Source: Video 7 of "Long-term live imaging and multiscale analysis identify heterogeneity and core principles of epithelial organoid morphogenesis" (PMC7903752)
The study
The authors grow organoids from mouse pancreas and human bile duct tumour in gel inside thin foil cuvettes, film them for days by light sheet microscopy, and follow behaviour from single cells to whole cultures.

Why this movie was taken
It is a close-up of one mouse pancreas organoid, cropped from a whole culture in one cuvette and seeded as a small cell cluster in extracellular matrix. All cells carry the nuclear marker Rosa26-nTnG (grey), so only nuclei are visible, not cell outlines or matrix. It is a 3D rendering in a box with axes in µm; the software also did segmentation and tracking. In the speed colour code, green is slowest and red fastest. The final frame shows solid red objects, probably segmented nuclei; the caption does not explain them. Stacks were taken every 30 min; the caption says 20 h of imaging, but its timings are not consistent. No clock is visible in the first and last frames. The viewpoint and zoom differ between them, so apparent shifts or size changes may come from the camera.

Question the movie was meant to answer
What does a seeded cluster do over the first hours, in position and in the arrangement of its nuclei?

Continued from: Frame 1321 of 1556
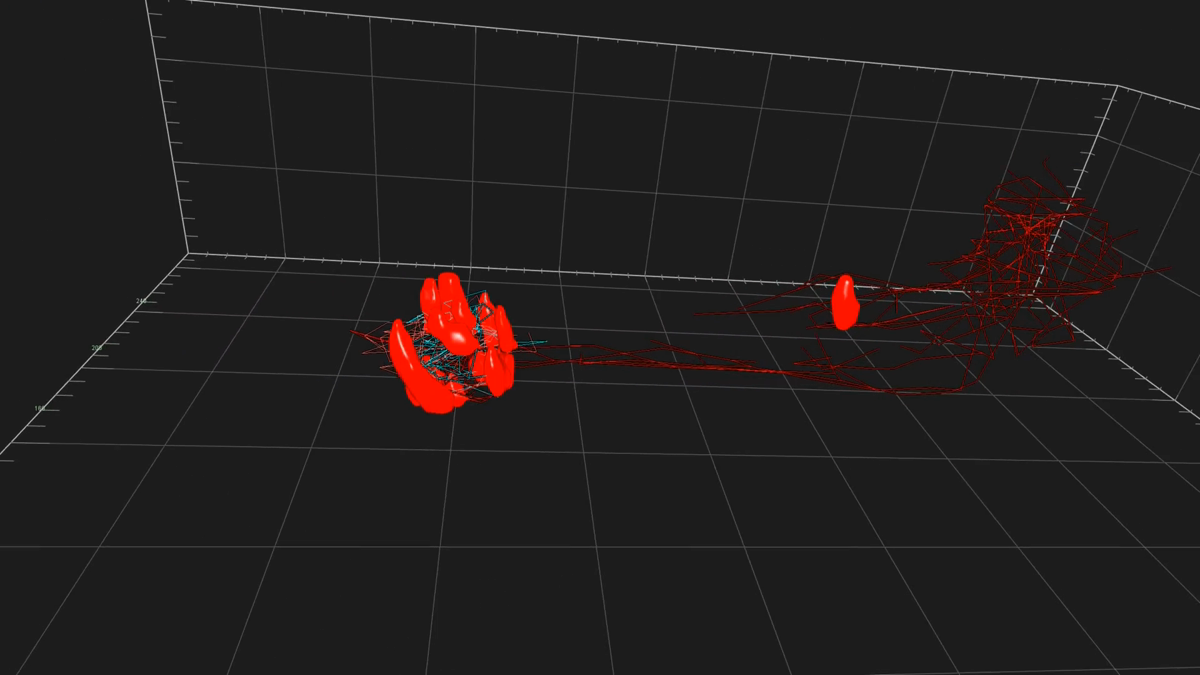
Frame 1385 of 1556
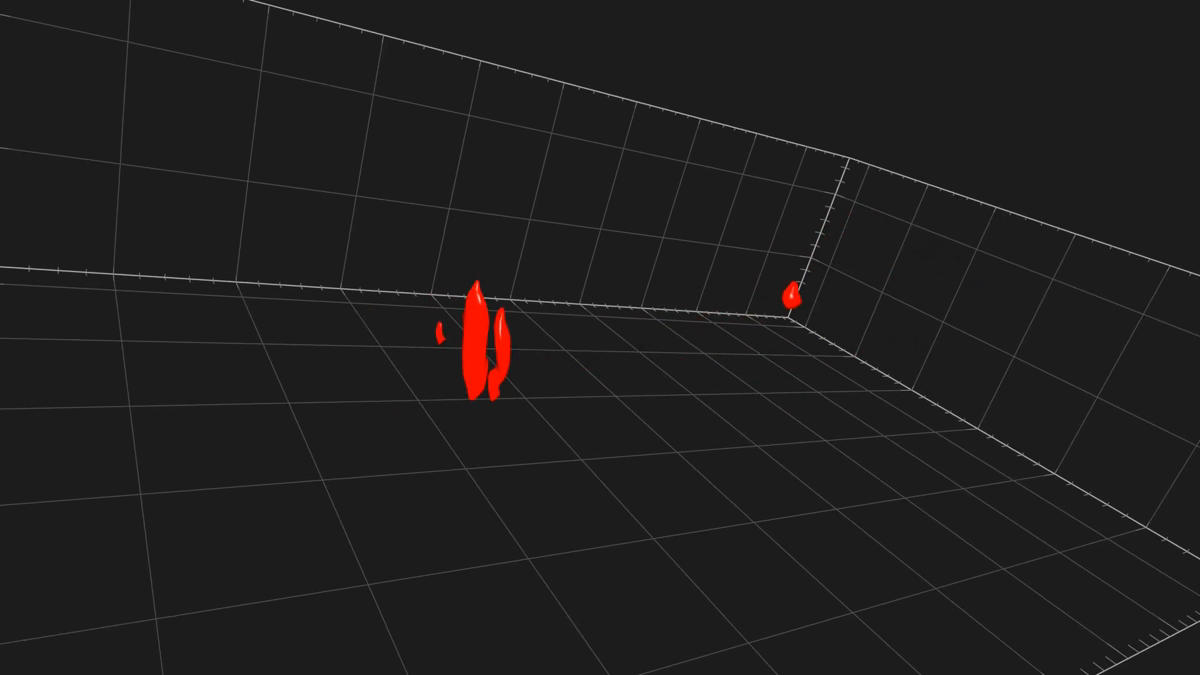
The organoid has settled, but its cells have not. The ball stays where the main track bundle ends, while nuclei first surround a gap, then crowd across the middle, then spread apart again. Short tracks keep filling the interior, so neighbour exchange or turning of the whole ball remains more likely than a stable lumen, although the changing viewpoint also opens and closes gaps. Cells here are probably still remaking junctions, without the shared apical surface that would hold a lumen open.

The ball then falls to two long objects and a fragment, and every track ends at once. This matches the dim time point seen before, so it is probably failed segmentation and not mass cell death.

The lone nucleus slims, goes undetected while the ball is still well segmented, then returns as a small object where its old position should project. Its cell probably stayed in place near the detection limit. That weakens my suggestion that an absence means leaving, joining or dying, though its later fate remains open.

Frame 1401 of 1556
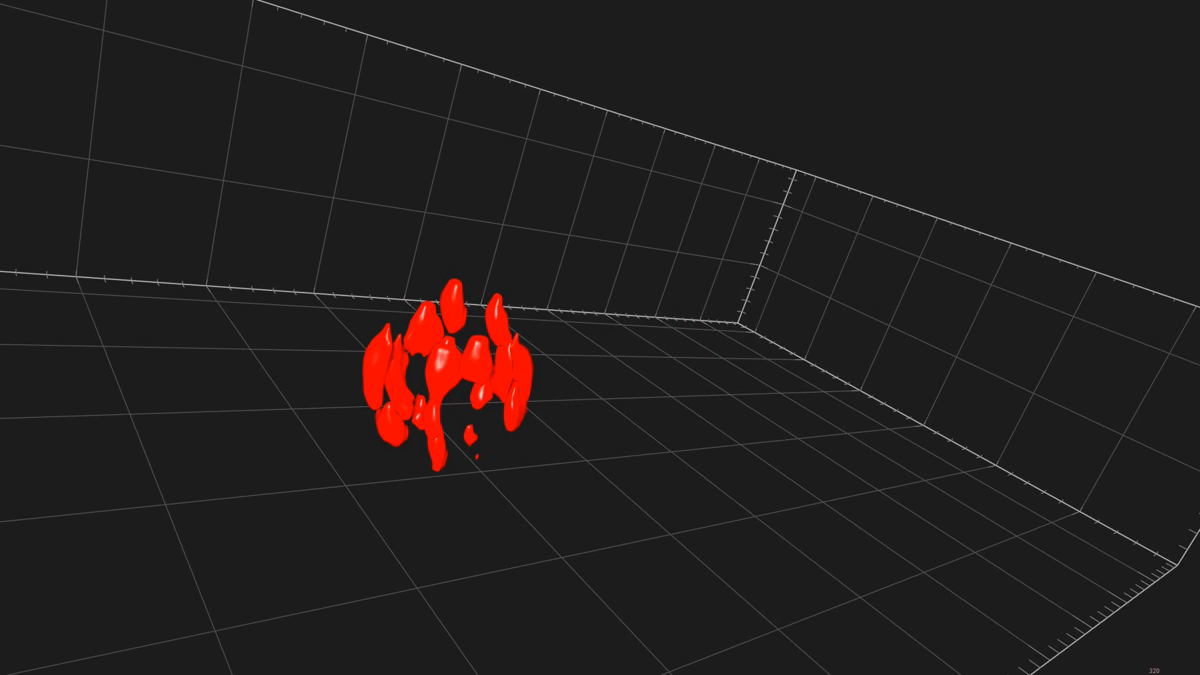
The organoid comes through the signal gap alive and more spread out: well over a dozen segmented nuclei now stand apart around darker spaces, in place of two long objects and a fragment. Between these states almost nothing is detected, and the fuller body then appears in one step. Dead cells could not recover this way, so the gap is a failure of detection. Only the viewpoint changes afterwards, so a single recorded stage is probably being held; earlier passes showed the body still widening and rearranging after the gap, so its stillness here is not a settled organoid.

If these are consecutive 30-min stacks, division is too slow to explain the whole increase. Better separation of touching nuclei, or a longer unrecorded interval that allowed divisions and lumen expansion, is more likely.

The nuclei along the rim, with others apparently on the near side, fit a shell around a fluid-filled lumen, but no tracks link them to the migrating founders and the interior is unseen.

The lone nucleus does not return, although its old place stays in view. This weakens my view that it merely hovered near the detection limit; its cell may have moved or died.

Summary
The seeded pancreas cells behave as a cohesive but fluid group. About eight nTnG nuclei first compact (frames 1–13), take in a nucleus beside them, and jostle within their starting area. They then stream out as a chain, travel roughly 200 µm in projection, overshoot slightly and regather into a ball by frame 157. Leaders probably pull on matrix through integrins, cadherin junctions keep followers attached, and actomyosin tension draws the chain together, but none of these is labelled. After arrival, travel nearly stops while nuclei keep rearranging (frames 157–189). The signal then fades over several stages, goes blank, and returns in a body about 20–25% wider, with well over a dozen nuclei around darker spaces (frames 201, 525, 1401). This is consistent with an early shell, perhaps after division.

The movie replays this sequence, partly in reverse: backward around frames 221–289, 613–697 and 921–953, forward again to frames 461, 893 and 1401. Frame numbers are therefore not elapsed time. The run spans at least 15 recorded stages; if each is one 30-min stack, it took 7 h or more, at no more than about 27 µm/h. Migrating chicken gut organoids move through Matrigel at 10–20 µm/h (PMC6514079). By the same rule the first pass, with more than 60 stages, would exceed the stated 20 h, so these hours are uncertain, and the signal gap may hide longer intervals.

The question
The movie answers this partly. Position is the clearer part: the cluster lingers, then moves collectively and settles, shown by the journey to frame 157, its repeat to frame 461, and the tracks in frames 893 and 1321. The fixed box and the nucleus left behind argue against drift or camera motion as the main cause. Track colour does not help, because whole paths change shade between neighbouring stages.

The nuclei go from a loose group to a compact body, a chain, a ball, and probably a shell-like arrangement (frames 1, 13, 157, 1321, 1401). Whether that last step is a true lumen, and whether division supplied the extra nuclei, is not answered. Tracks stop at the dim stage, and exact timing is unavailable.

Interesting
1. *Shared paths.* Separated nuclei precede the group, and follower tracks converge on one main bundle (frames 1145–1321). Leaders may open or align matrix; mammary cohorts pull at their front and align collagen into microtracks (PMC4499882). I am moderately confident in the ordering, but not in the mechanism. Test: image labelled matrix and membranes, ablate leaders, and inhibit matrix proteases and contractility separately.

2. *Two outlying cells.* One nucleus separates from the tail, follows for about 100 µm, stops, shrinks before the general fade, and is missing from the fuller stage (frames 70–189, 1401). Another lies still ahead, shifts toward the approaching chain, shrinks and vanishes beside it (frames 31–97, 325–331). Detachment of the first is likely; both fates are unknown, and the second may have left the crop. Test: follow them with E-cadherin and death reporters in a wider volume, using mosaic labels to establish lineage.

3. *Fluid ball before shell.* After the run, short tracks cross the central gap (frame 1321), before nuclei appear spread out (frame 1401). Cells may exchange places before polarising around a lumen. Confidence is low, because linking errors or whole-ball turning, which is common in other organoids (PMC6514079), could draw such tracks. Test: image membranes and an apical marker at shorter intervals, with a mitosis reporter.

